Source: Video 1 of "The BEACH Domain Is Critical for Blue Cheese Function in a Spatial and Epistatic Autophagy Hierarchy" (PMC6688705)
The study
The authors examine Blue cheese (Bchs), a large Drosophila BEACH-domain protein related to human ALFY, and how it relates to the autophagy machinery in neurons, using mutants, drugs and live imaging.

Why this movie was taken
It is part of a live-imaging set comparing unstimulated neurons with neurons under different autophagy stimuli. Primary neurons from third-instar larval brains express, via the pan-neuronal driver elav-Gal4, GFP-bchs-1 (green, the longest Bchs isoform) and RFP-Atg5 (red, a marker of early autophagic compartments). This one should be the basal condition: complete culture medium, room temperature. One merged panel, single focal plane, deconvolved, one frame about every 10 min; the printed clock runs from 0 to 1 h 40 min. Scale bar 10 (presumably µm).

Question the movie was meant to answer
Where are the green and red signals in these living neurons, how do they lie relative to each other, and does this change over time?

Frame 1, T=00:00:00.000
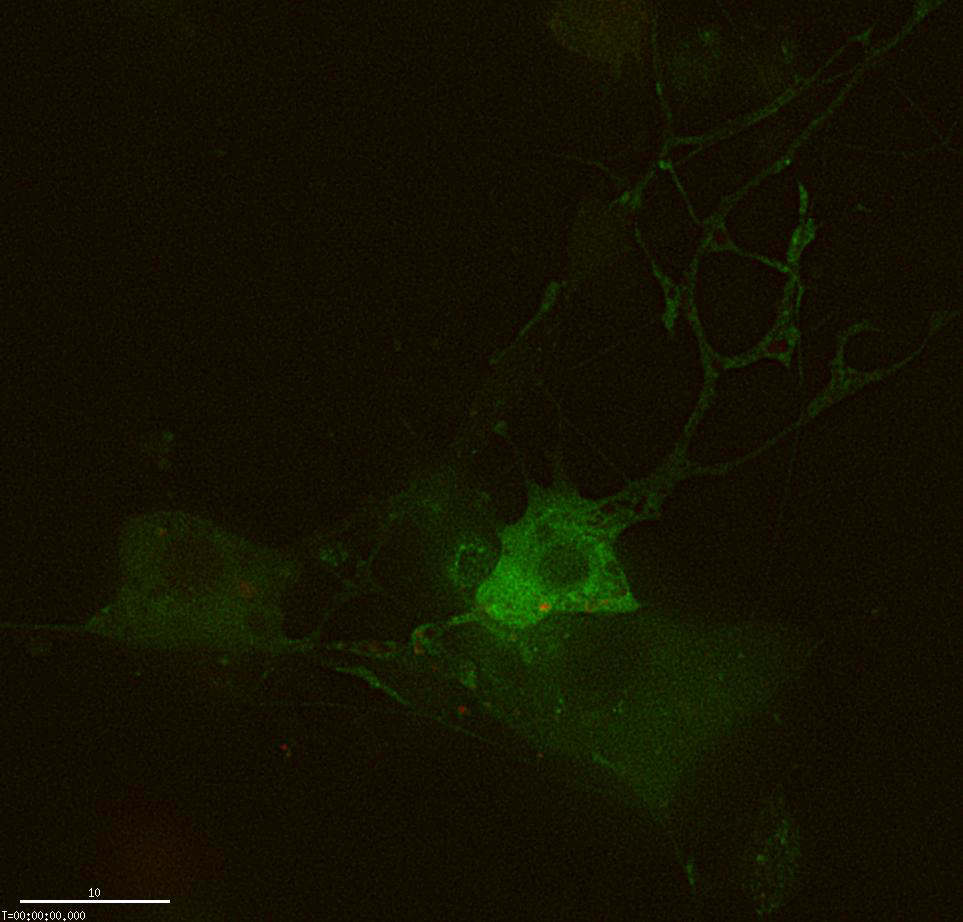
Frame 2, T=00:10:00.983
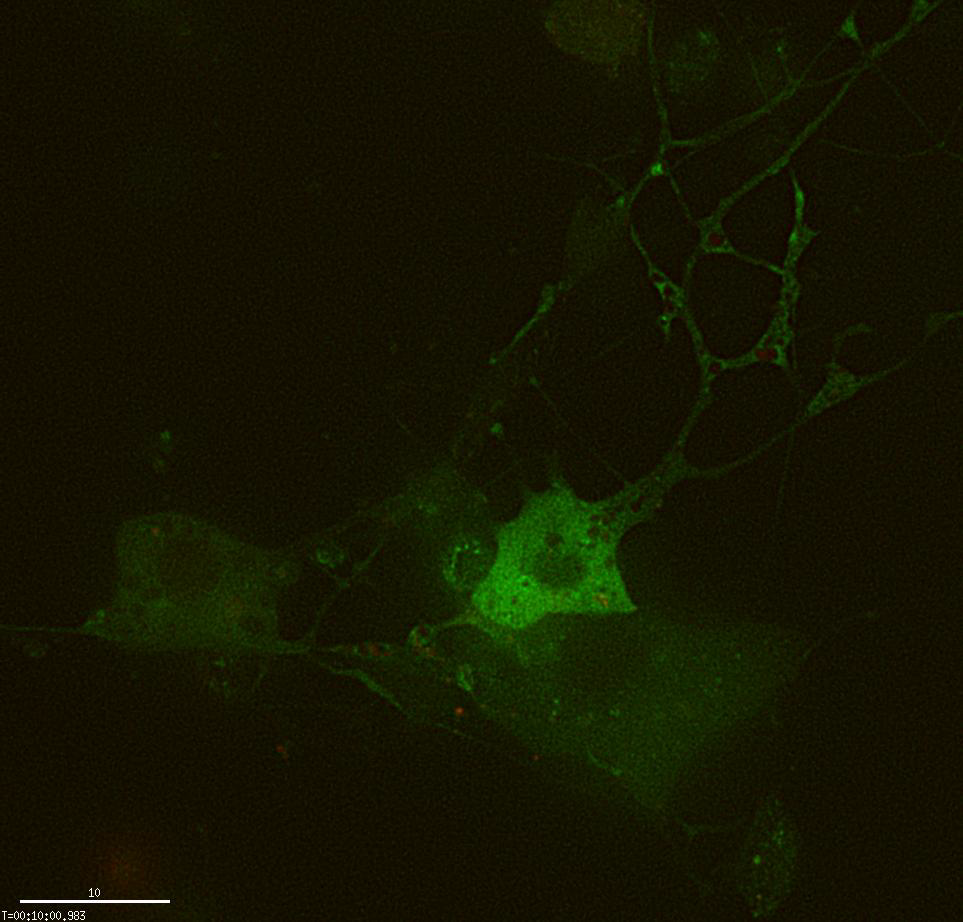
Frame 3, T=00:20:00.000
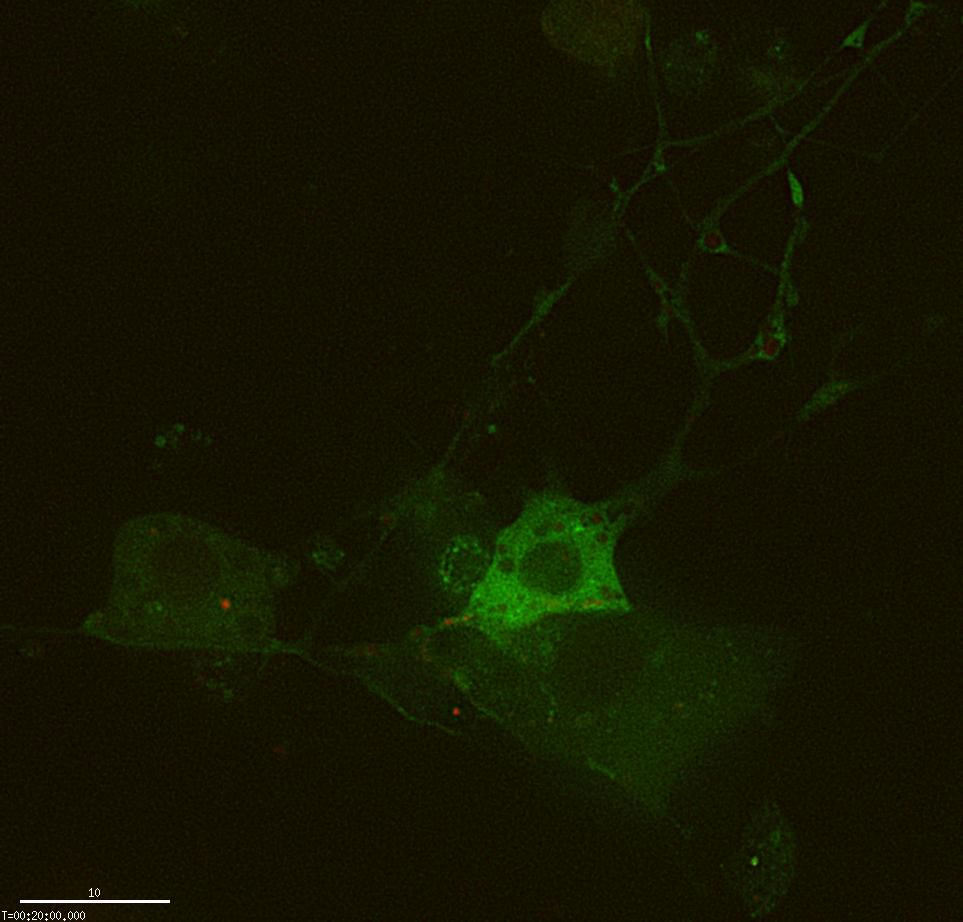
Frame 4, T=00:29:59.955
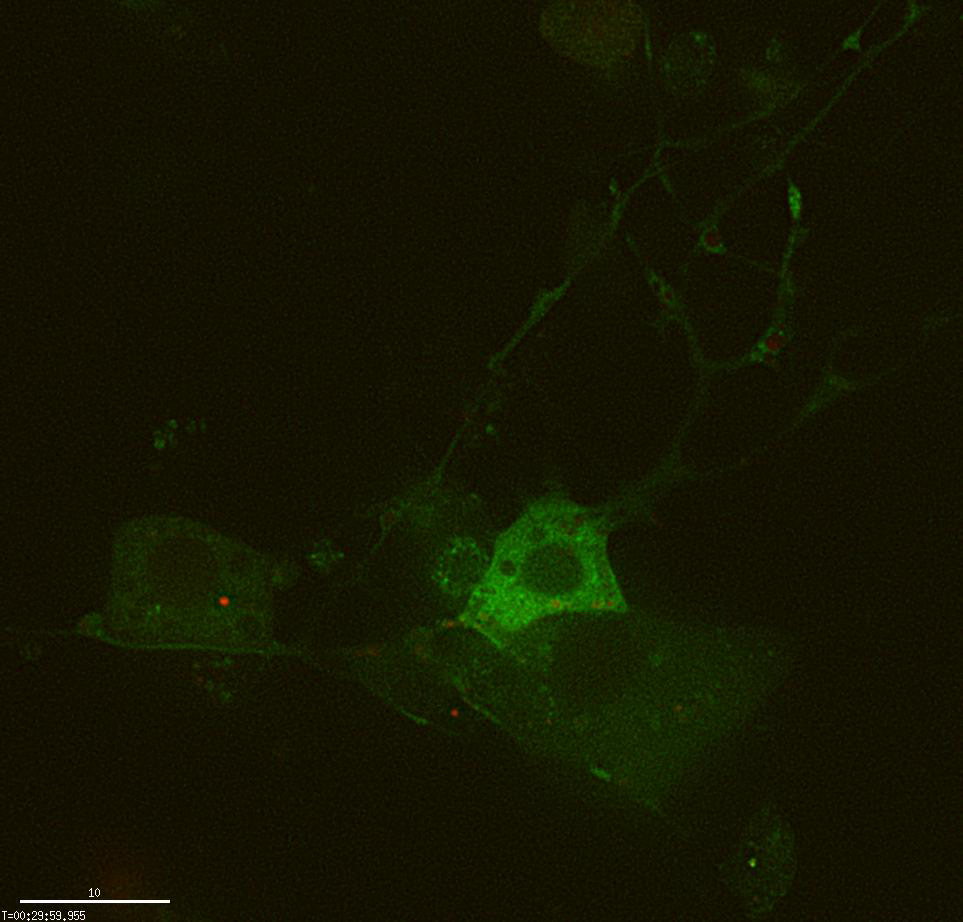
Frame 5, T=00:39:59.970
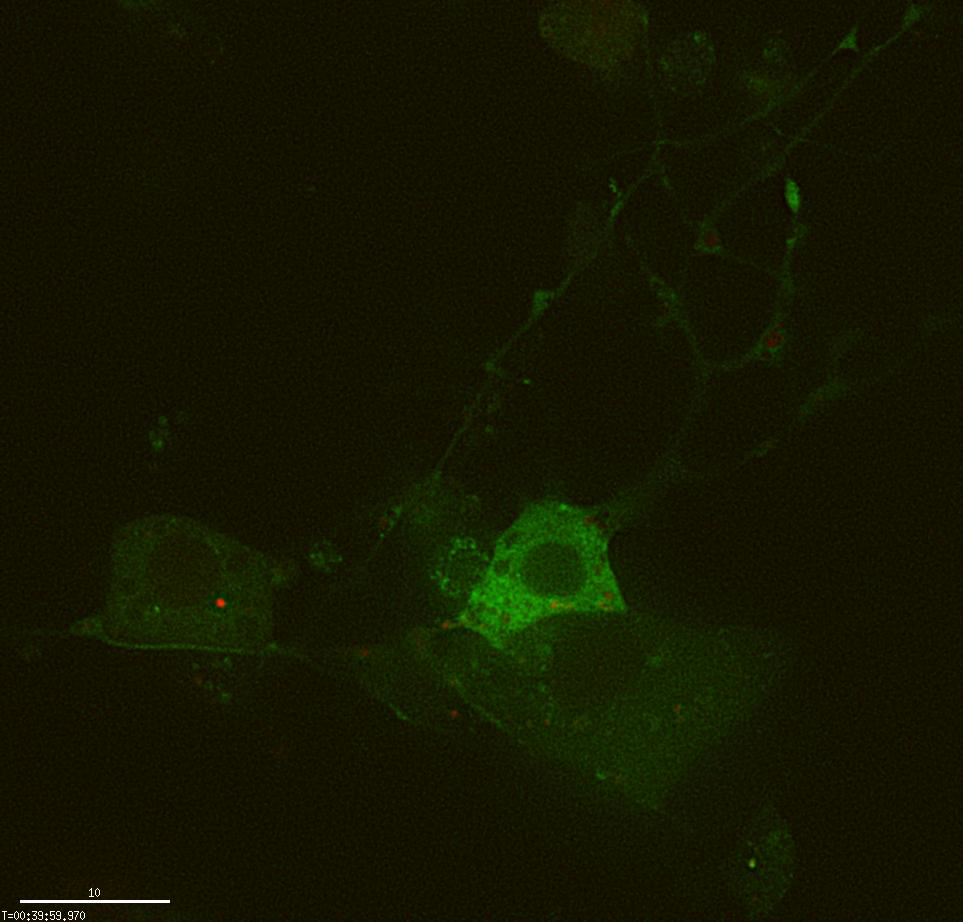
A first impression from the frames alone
Neurites keep Atg5-containing, Bchs-excluding compartments parked at swellings for the whole movie. Seen: pockets about 1 µm wide hold RFP-Atg5, exclude GFP-Bchs and stay at the same swellings for 100 min, with no net movement toward the soma. Established: Atg5 normally leaves the membrane around autophagosome closure, and in many neurons autophagosomes move retrogradely. Inference: these may be stalled autophagosomes, local degradative stations in which acid-resistant RFP persists, or damaged neurite varicosities. Fixed position in an unstimulated neuron is not explained by the background. Individual compartments could be exchanged between frames.

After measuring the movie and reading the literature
Red-filled vacuoles stay put in fly neurites
In one movie of resting fly neurons, two roughly micrometre-wide pockets, filled with a red-tagged autophagy protein and dark for green Blue cheese protein, were seen at the same two neurite swellings in all 11 ten-minute frames, but what these pockets are was not tested and many pockets without clear red are dark for the green protein too.

What cannot be said comes first: no lysosome marker, free-RFP control, photobleaching or fast imaging exists for this movie, so the nature of these bodies, and whether each is one object throughout, is untested. The finding is two sites in one movie.

Neurons wrap waste in autophagosomes, many of which travel from neurites toward the cell body. The first reader noticed Atg5-labelled, Bchs-free pockets parked in neurite swellings of an unstimulated neuron.

The pixels bear this out at two places, a branch-point triangle and the right-hand swelling of the loop, each in 11 of 11 frames. Red stands 9-31 SD over background. Centred on the green minimum, red is highest in the middle and green is at background, with a green rim 0.7 µm out. Bleed-through cannot do that. After drift correction the first stays within 0.25 µm of its start. The second wanders by up to 1.3 µm and ends 0.6 µm away; it is multi-lobed in some frames, so vacuoles may be exchanged there.

Two parts of the reading weaken. Of 40 other green-hole detections, 32 have little red and 8 have weak red, so lack of green looks like displacement of a cytosolic protein, or acid quenching of GFP, rather than a property of Atg5 compartments. These holes were not checked singly. And red fills the pocket, whereas Atg5 leaves the membrane when the autophagosome forms. I infer a late degradative vacuole with surviving RFP (about 0.5), ahead of an overexpression deposit (0.18) and a stalled early autophagosome (0.12).

Lasting red bodies in neurites appear in 4 of 5 further movies, chosen by eye. In Video_3 two spots moved under 0.5 µm in 190 minutes; in Video_5 two stayed within about 1.3 µm; Video_2's spot jumps locally and fades at times. In Video_6 one red vacuole holds its place, but the distal body seems to shift about 8 µm away from the soma before parking. The green dip was not measured at red spots in those movies, though Video_6 shows ringed vacuoles by eye. Thus persistence repeats and Bchs exclusion is not shown to. Ten-minute sampling also misses fast passage of other vesicles.

The paper crops this cell to its soma in Fig S9A and does not mention these pockets. It does describe Atg8a in a focal axonal swelling under mutant huntingtin and suggests blocked transport. A review reports that mature autophagic vacuoles are more often stationary in proximal axons. What is left as new is a basal RFP-Atg5 example: a small case of a known kind.

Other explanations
(1) RFP-Atg5 overexpression deposit or protein aggregate that excludes GFP: 0.18. For: filled, long-lived. Against: similar holes without clear red nearby; no free-RFP control. (2) Stalled autophagosome keeping Atg5 on its membrane: 0.12. For: the marker, persistence. Against: no resolved red rim; 10-min sampling cannot show stalling. (3) Autofluorescent or engulfed material, or damage swellings from dissociation: 0.10. For: debris in the culture, dim red. Against: none decisive; no unlabelled control. (4) Successive vacuoles at one site: 0.07, mostly for B, which is multi-lobed and wanders; A stays within 0.25 µm. (5) Bleed-through, ringing or display artefact: 0.03. Against: red peaks where green is lowest, 9-31 SD, 22 of 22 site-frames. Acid quenching of GFP inside the pocket cannot be told from true absence of Bchs.

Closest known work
Nearest opened: PMC6688705 (the source), Atg8a held in a focal axon swelling under Htt Q128; same kind, different marker and stressed condition. It cites altered lysosome transport in bchs mutants (Lim and Kraut 2009, not opened). PMC10778363 (review, passages read): mature autophagic vacuoles in proximal axon are more stationary or bidirectional than immature ones, and large LC3 structures in the soma are stationary or oscillate over a few micrometres; largely mammalian work and LC3. PMC9768381 (passages): bins a stationary/bidirectional class of axonal vesicles. PMC5235353 and PMC6176938: search openings only. Left as new: only the basal RFP-Atg5 example with a filled red centre and a GFP-Bchs hole, 2 sites in 1 movie. The search covered titles and abstracts only.

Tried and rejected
Bleed-through or ringing (rejected: opposite hole-centred profiles). Drift as the cause of B's movement (rejected: about 11 px corrected, B still wanders). Red pockets at many swellings (rejected: 2 sites with strong red). Bchs exclusion specific to Atg5 compartments (not supported: 32 of 40 other hole detections below 5 SD red). Rising red in mid-movie as biology (rejected: goes with focus). Green dip at red spots in other movies (measured, not found in Videos 2, 3, 5 and 6; in thin neurites the outer ring falls partly outside, so it is a weak test). First Video_6 tracking stopped on an error and was rerun; its early frames lost the distal spot. A red spot followed in the left soma moved about 27 px between frames 3 and 7, so the method can report movement, although that spot may not be one object.

